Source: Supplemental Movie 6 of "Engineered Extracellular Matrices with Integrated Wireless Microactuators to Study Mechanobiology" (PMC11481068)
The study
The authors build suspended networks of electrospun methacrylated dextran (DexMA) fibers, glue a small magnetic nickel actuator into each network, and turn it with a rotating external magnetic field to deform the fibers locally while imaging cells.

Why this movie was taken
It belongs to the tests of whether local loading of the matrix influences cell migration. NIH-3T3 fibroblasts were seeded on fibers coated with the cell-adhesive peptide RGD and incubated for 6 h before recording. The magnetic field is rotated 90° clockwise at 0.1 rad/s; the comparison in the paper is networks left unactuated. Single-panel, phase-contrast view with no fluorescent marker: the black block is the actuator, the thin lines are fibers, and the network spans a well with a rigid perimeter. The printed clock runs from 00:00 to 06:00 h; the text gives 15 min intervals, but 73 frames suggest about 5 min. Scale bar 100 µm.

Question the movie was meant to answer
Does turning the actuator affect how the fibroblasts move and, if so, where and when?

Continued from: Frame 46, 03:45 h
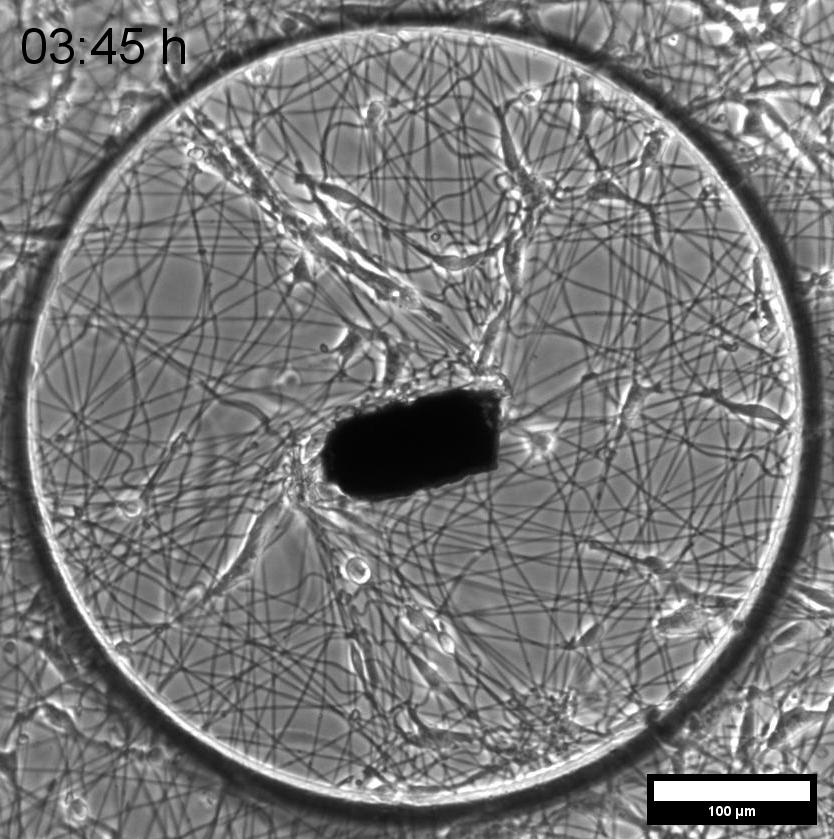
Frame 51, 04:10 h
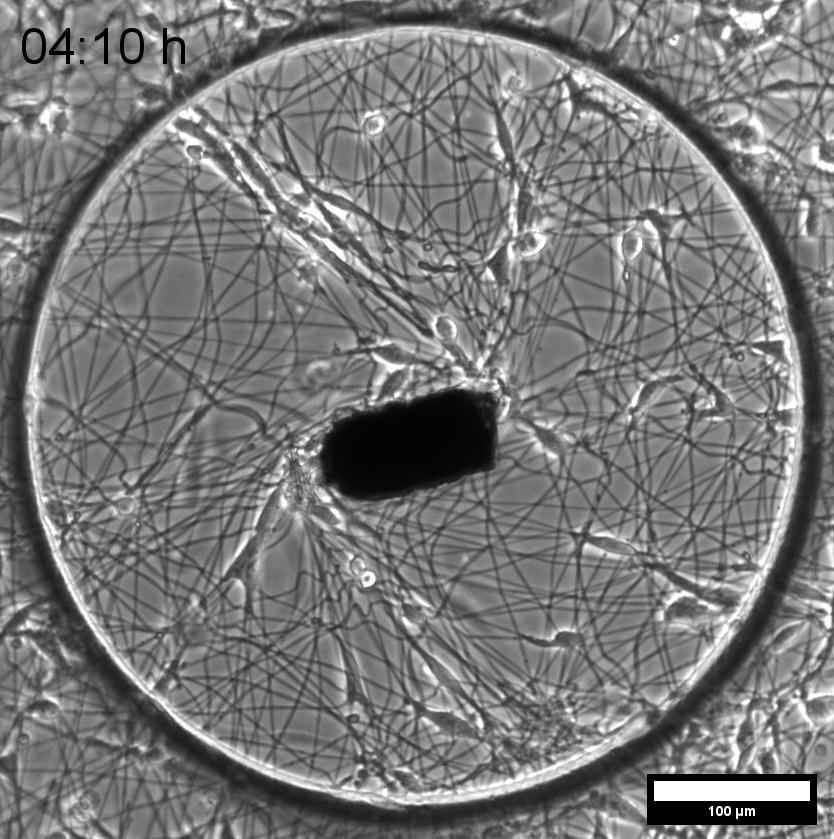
The fibroblasts near the swept end are exchanging anchorage while the block barely moves, so their separate pulls probably now nearly balance. The bundle cell that had recoiled follows its new inward process, re-elongates, then rounds at about 04:00 and ends some 30 µm closer, still tethered toward the block. Contact guidance, or an anchor left at the tip, therefore probably outlasts recoil.

On the outer strand, the inner cell retracts outward and rounds by 03:55, leaving fibers splayed below it. The arched spindle shortens onto that strand, and the fibers it vacates are crimped, as expected once traction is removed.

At the opposite end, the fan cell that rounded at 03:35 becomes two adjoining, similar-sized bodies by 03:55, most likely by division, since it had been one smooth sphere for about 20 min. Beside it, a neighbouring fan cell apparently runs about 50 µm inward by 04:00. The large spindle there loses its outer tip and branches.

Farther out, a rim spindle recoils onto its neighbour, overlaps it, then the two separate by 04:05, suggesting contact repolarizes cells independently of magnetic strain.

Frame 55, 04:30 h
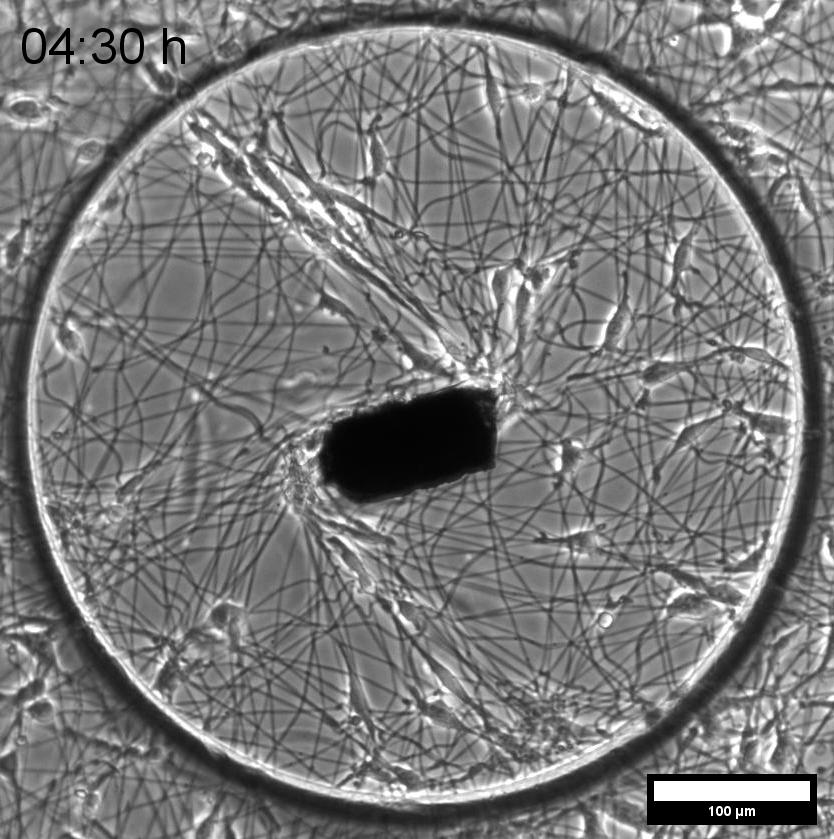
The fibroblasts lose hold on the far side of the block while regaining it at the swept end. At the opposite end, the large branched spindle lets go of the block between 04:20 and 04:25 and snaps back at least 40 µm rimward into a compact cell. The block nevertheless ends where it began, so the remaining pulls, or the magnet and fiber elasticity, probably absorb the loss.

On the outer strand, a cell apparently jumps about 40 µm through the junction by 04:20 as its rimward link thins. Cells then cluster at the junction and stretch toward the block. The round bundle cell flattens into the swept end, completing its return, whereas the short-face cell detaches and retracts outward.

Rounding here has different outcomes. A flank cell rounds, then becomes a spindle farther inward, probably an adhesion reset. The two round fan bodies instead flatten onto the fibers from 04:20, as daughters re-attaching after division would, making fragmentation less likely. Off the short face, near the rim, a spindle lengthens steadily between a fiber junction and an advancing tip.

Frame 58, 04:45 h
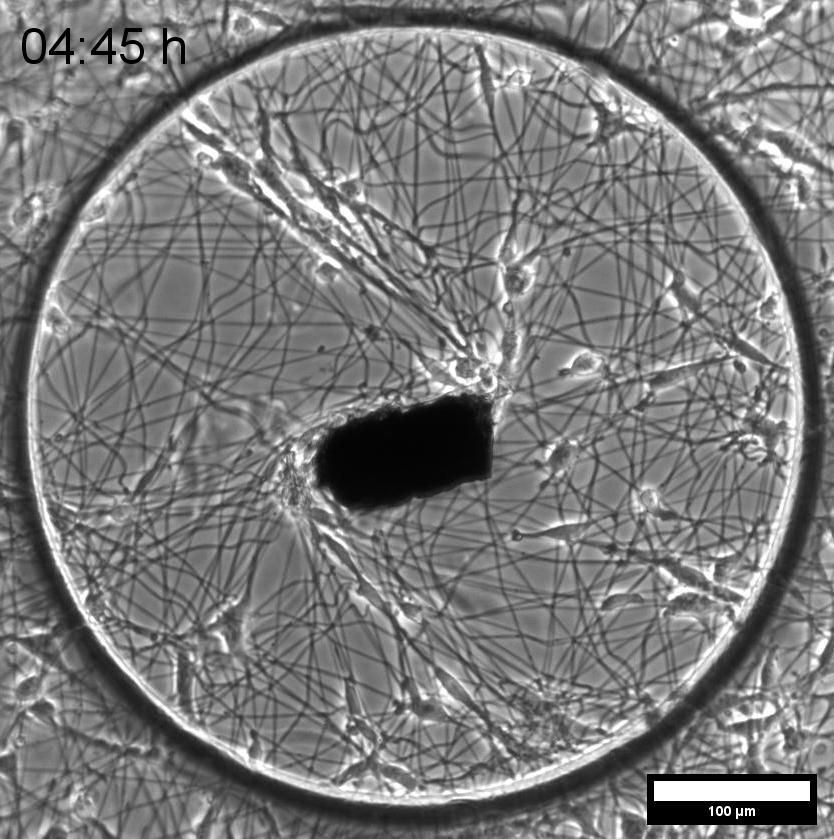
The fibroblasts lose grip on tracks at the swept end, then re-anchor as compact cells. The elongated tether beside the bundle breaks by 04:35: its inner part retracts into phase-bright bodies against the block, while its outer part rounds at the bundle's flank. It was probably a tandem pair parting, though fragmentation is possible.

Off the short face, the lengthening spindle makes a slingshot step. Between 04:35 and 04:40 its rear lets go of the junction near the rim and retracts about 60 µm, while its body snaps about 30 µm to the leading tip and rounds. NIH-3T3 cells on DexMA fibers do this when trailing adhesions fail and stretched fibers recoil (PMC6414652). Its path runs along the rim more than toward the block.

On the outer strand, one of two cells spanning to the block withdraws and rounds by 04:40. The two-legged link narrows to one line, and the junction's side branches slacken. The block shifts about 5 µm away from this region, as expected if net traction fell.

A flank spindle travels about 30 µm toward the block and compacts, and another cell joins the bundle sideways, while an opposite-end spindle slides outward along the fan. The directions remain mixed despite a nearly constant magnetic load, favouring local adhesion turnover as the driver.

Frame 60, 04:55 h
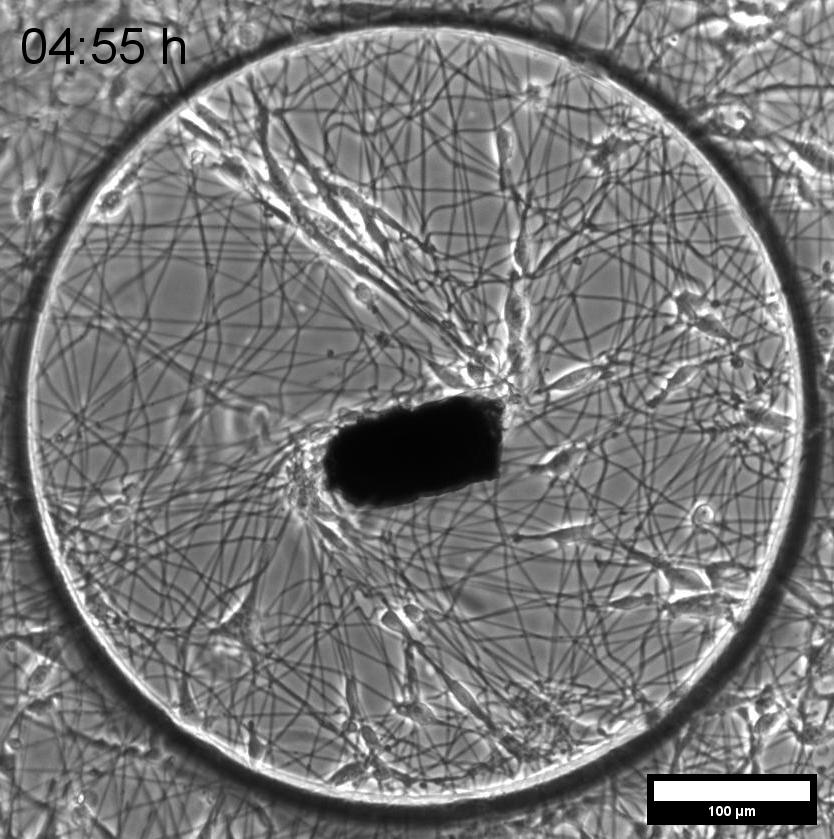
The fibroblasts regain traction at the swept end while losing it at the opposite end. By 04:50 the round outer-strand cell has become a spindle reaching toward the block, and the junction straightens, yet the block has not moved. By 04:55 it shifts about 4 µm toward its short-face side. In that same five minutes two cells let go at the opposite end: a spindle in the mesh beyond it recoils roughly 35 µm rimward into a compact body, and a long fan spindle releases near the block and recoils about 40 µm rimward into a round one. The mesh cell's release fits the direction of the shift, so lost counter-pull probably lets the block move; losing the fan's pull alone would not, and the short-face cell, now stretched into a spindle, could help.

A rim spindle in line with the outer strand jumps about 35 µm inward by 04:55, probably by rear release, and the round bodies packed against the block flatten, so their detachment was reversible. The round cell on the bundle's flank shifts about 25 µm inward without spreading, whereas the cell that slingshot, still round, drifts about 35 µm outward, so direction still varies under a near-constant magnetic load.

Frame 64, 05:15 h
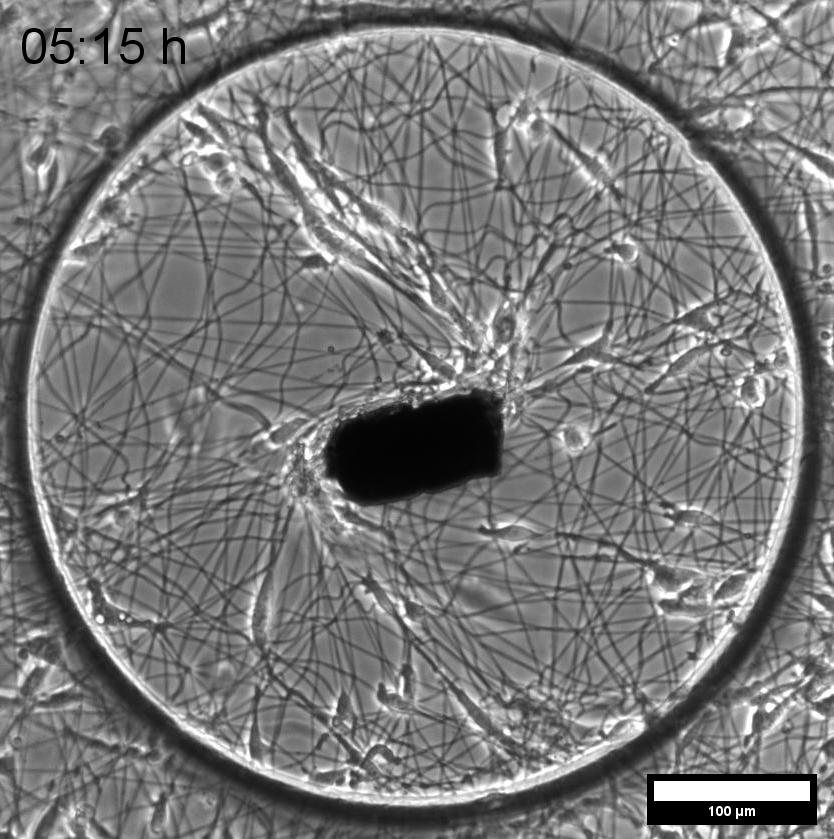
The fibroblasts on the outer strand lose their mechanical connection to the block. The middle cell slides outward by 05:00 and parts from the inner one by 05:05. It then rounds up and reaches the rim-side cell, apparently 70–80 µm away from its start, while the inner cell compacts at the swept end and fibers between them splay. Traction from both cells probably overloaded the shared link; stored tension could add recoil to crawling. Yet the block moves no more than about 3 µm, so other pulls or elastic and magnetic restraint probably hold it.

Elsewhere, a close pair separates; one member rounds and drifts inward, while the star-shaped cell near the rim becomes a spindle. The cell facing the short end rounds within the last five minutes.

Recovery occurs simultaneously: a triangular cell and the round bodies on the fan elongate again, and a flank spindle advances roughly 30 µm inward. These asynchronous changes under nearly fixed magnetic strain again favour local adhesion turnover.

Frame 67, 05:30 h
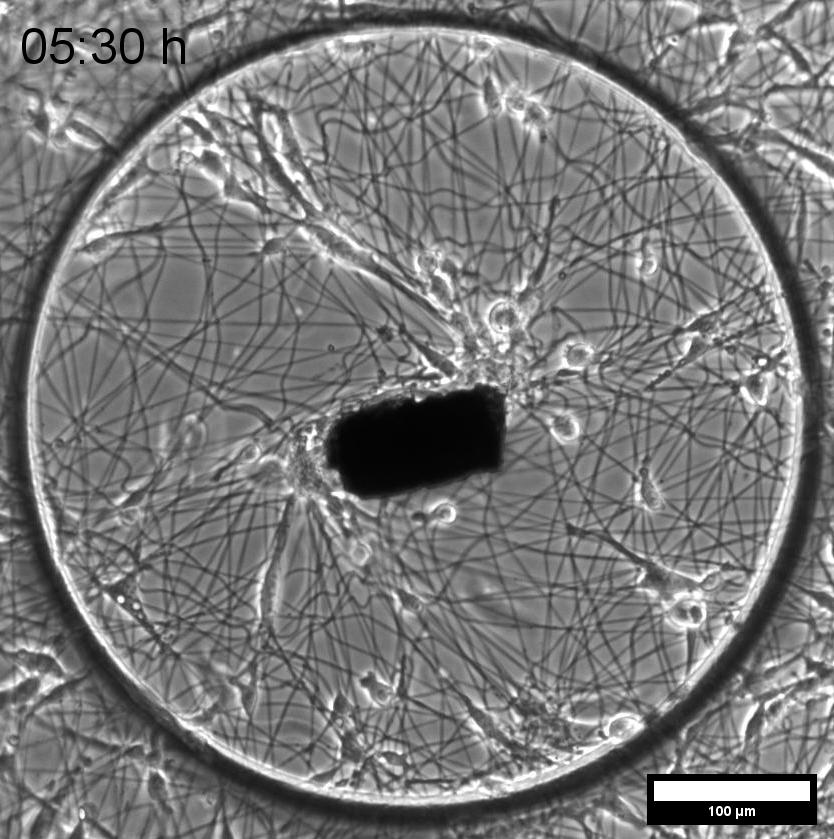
The fibroblasts keep dropping anchors on both sides of the block. By 05:20 a spindle in the opposite-end fan has released and been drawn about 20 µm inward into a compact body, and the block has shifted about 5 µm toward the bundle, probably because the counter-pull fell. Yet between 05:25 and 05:30, when cells on one of the bundle's two strands collapse into compact bodies, leaving crimped fibers, the block hardly moves. The remaining spindle strand, the magnet and fiber elasticity may share that load.

At the swept end, the cell on the corner rounds within ten minutes, through mitotic entry or lost adhesion. The triangular cell nearby snaps inward, then rounds slightly farther out. The short-face cell withdraws outward and rounds.

Inward migration persists off the tautened tracks: a flank cell moves about 40 µm toward the block, fairly steadily, and compacts, while another near the rim extends a long inward process. However, spindles on the bundle's rim-side flank retract toward the rim, so no common direction emerges.

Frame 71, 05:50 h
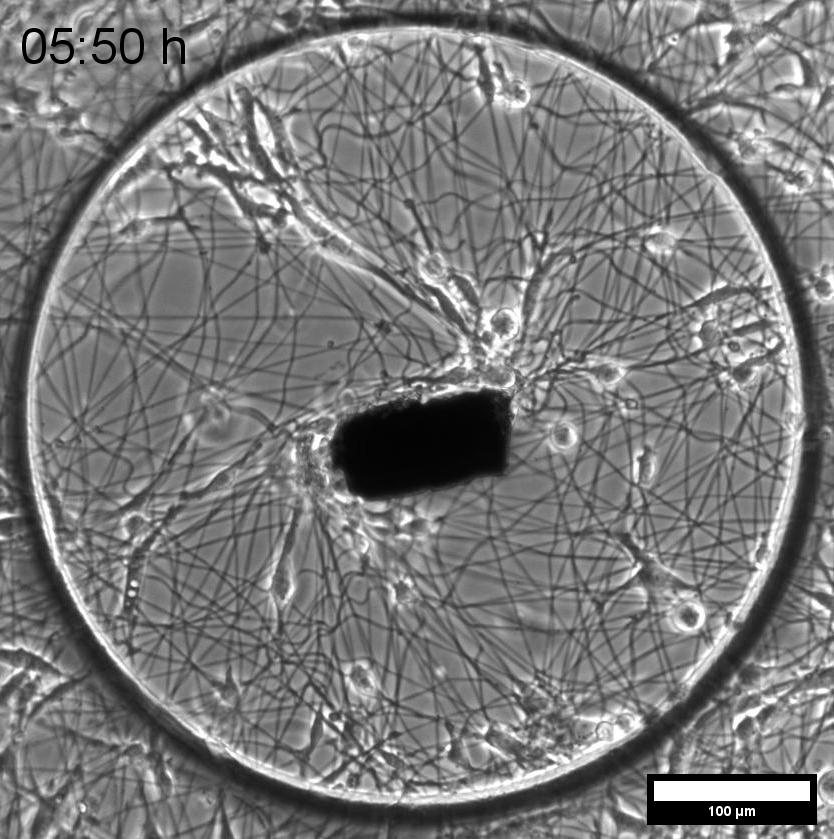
The fibroblasts rebuild anchorage around the block through respreading, with little net gathering. Beside the bundle, the compact bodies that collapsed onto one strand elongate into spindles from 05:40. A swept-end cell extends into an arched spindle pointing away from the block, and the round cell on the outer side stretches, shifting about 20 µm outward while keeping a tether to the block. The collapses therefore look reversible, as adhesion failure followed by renewed protrusion would be.

At the opposite end, compact band cells elongate outward and a straight strand forms toward a rim cell, probably tensed by traction from both. The cell that reached the block's flank respreads into a branched form. Yet the block drifts 3–4 µm toward the swept end, perhaps helped by a fan spindle that compacts late.

The long inward process near the rim withdraws about 25 µm without carrying its cell inward, and the bundle spindle retracts rimward. The corner cell stays round and undivided, so mitosis remains unresolved.

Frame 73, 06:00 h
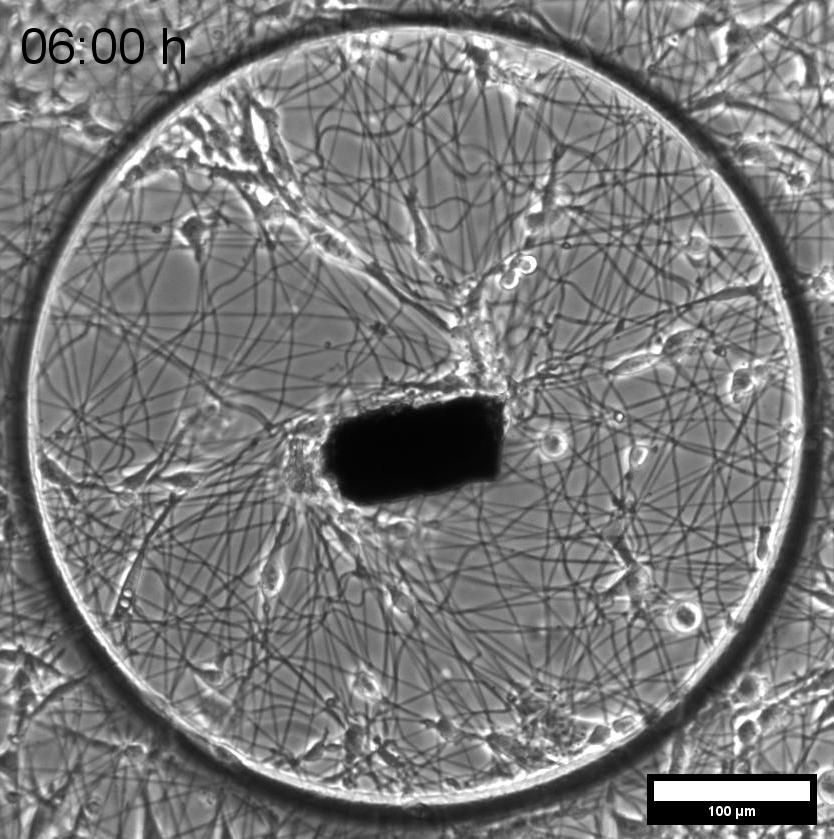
The round fibroblast at the swept-end corner appears to have divided, which would settle the open question of its rounding. About 30 min after it became fully round, two adjoining bodies appear at 05:55 and are similar, smooth spheres by 06:00. Their roughly 35 µm outward jump leaves some doubt about identity. The arched spindle straightened and moved outward at the same time, so released fibers may have carried the dividing cell.

Anchorage is still being exchanged. The bundle-side spindles shorten into a dense mass against the block, while on the outer side a rim cell moves about 30 µm inward and lines up with the re-elongating cell there. At the opposite end, a spindle retracts about 35 µm rimward, yet the block shifts about 5 µm that way, probably because swept-end pull fell more.

Overall, turning the actuator displaced cells immediately and was followed by early elongation along tautened tracks. Later movement was mixed and mostly followed local adhesion turnover; attributing even the early response to loading requires the unactuated control.

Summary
NIH-3T3 fibroblasts grip suspended, RGD-coated fibers and move by extending along them, pulling and releasing, so cells and network continually change each other's mechanical setting. At 00:00 the cells were unevenly spread and grouped where fibers converge. By 00:05 the actuator had turned about 75° and then crept only about 4° further, carrying attached cells, tightening a bundle toward the rim cluster and buckling fibers elsewhere. From about 00:15 to 00:50, cells elongated along taut tracks, and at 00:35 a rounded cell joined the bundle as its innermost spindle. By 02:10 a bundle cell had surged inward, probably by rear release. Thereafter elongation, recoil, rounding and respreading alternated, largely out of step between regions. Bundle cells densified their strand at 03:35, then one recoiled about 60 µm by 03:40. Off the short face, a spindle slingshot to its leading tip at 04:40. Outer-strand cells parted by 05:05. At 06:00 a dense cell mass linked the bundle to the block, so the tightened path remained in use. Actomyosin traction probably drove most late fiber movement, although no marker reports force.

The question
The movie answers this partly. Turning clearly moved cells passively within five minutes, most strongly near the actuator (00:00 to 00:05). An active response is plausible from 00:15 to 00:50, when cells elongated along the tightened bundle or were recruited onto it; inward advances there continued to 02:10. Cells also moved rimward, and from about 02:10 inward movement appeared off the tightened tracks, so tension seems to set the axis more than the direction. Causation remains unproven. There is no pre-turn recording, initial cell positions were uneven, and frame-to-frame change rose over the first two hours on the rigid surround too, so ordinary spreading contributes. In the study's companion recording of a block held at rest, the image near the block changed about as much as here, although its cells were denser and no cells were tracked.

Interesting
Block drift may report unbalanced cell traction. The block stepped about 4 µm toward its swept end as the opposite-end band released (01:40) and 7 µm after the 02:10 bundle release, yet hardly moved when bundle cells collapsed at 05:30. It wandered about 3 µm per 15 min here and nearly 5 µm in the companion recording at rest, so drift does not need a turn. Confidence is moderate that traction contributes and low for any single cell. Cutting tracks, inhibiting myosin and calibrating block stiffness under the field would test this.

Rounding seems to have two outcomes. A mesh cell rounded at 01:55 and had respread undivided by 03:45. A fan cell rounded by 03:35, became two bodies by 03:55 and flattened again from 04:20, and a swept-end cell became a doublet about 30 min after rounding. The first may be an adhesion reset or an abandoned mitosis; the others are probably divisions. Confidence is moderate; a histone reporter with labelled vinculin would separate these.

Cells can jump by releasing stored fiber tension. At 04:40 a spindle's rear retracted about 60 µm and its body snapped about 30 µm forward, as NIH-3T3 cells do on deformable DexMA fibers without any actuator (PMC6414652). Confidence in the jump is high; whether the turn made such jumps more frequent is unknown. Counting them in turned and unturned networks, with beads on the fibers, would test it.

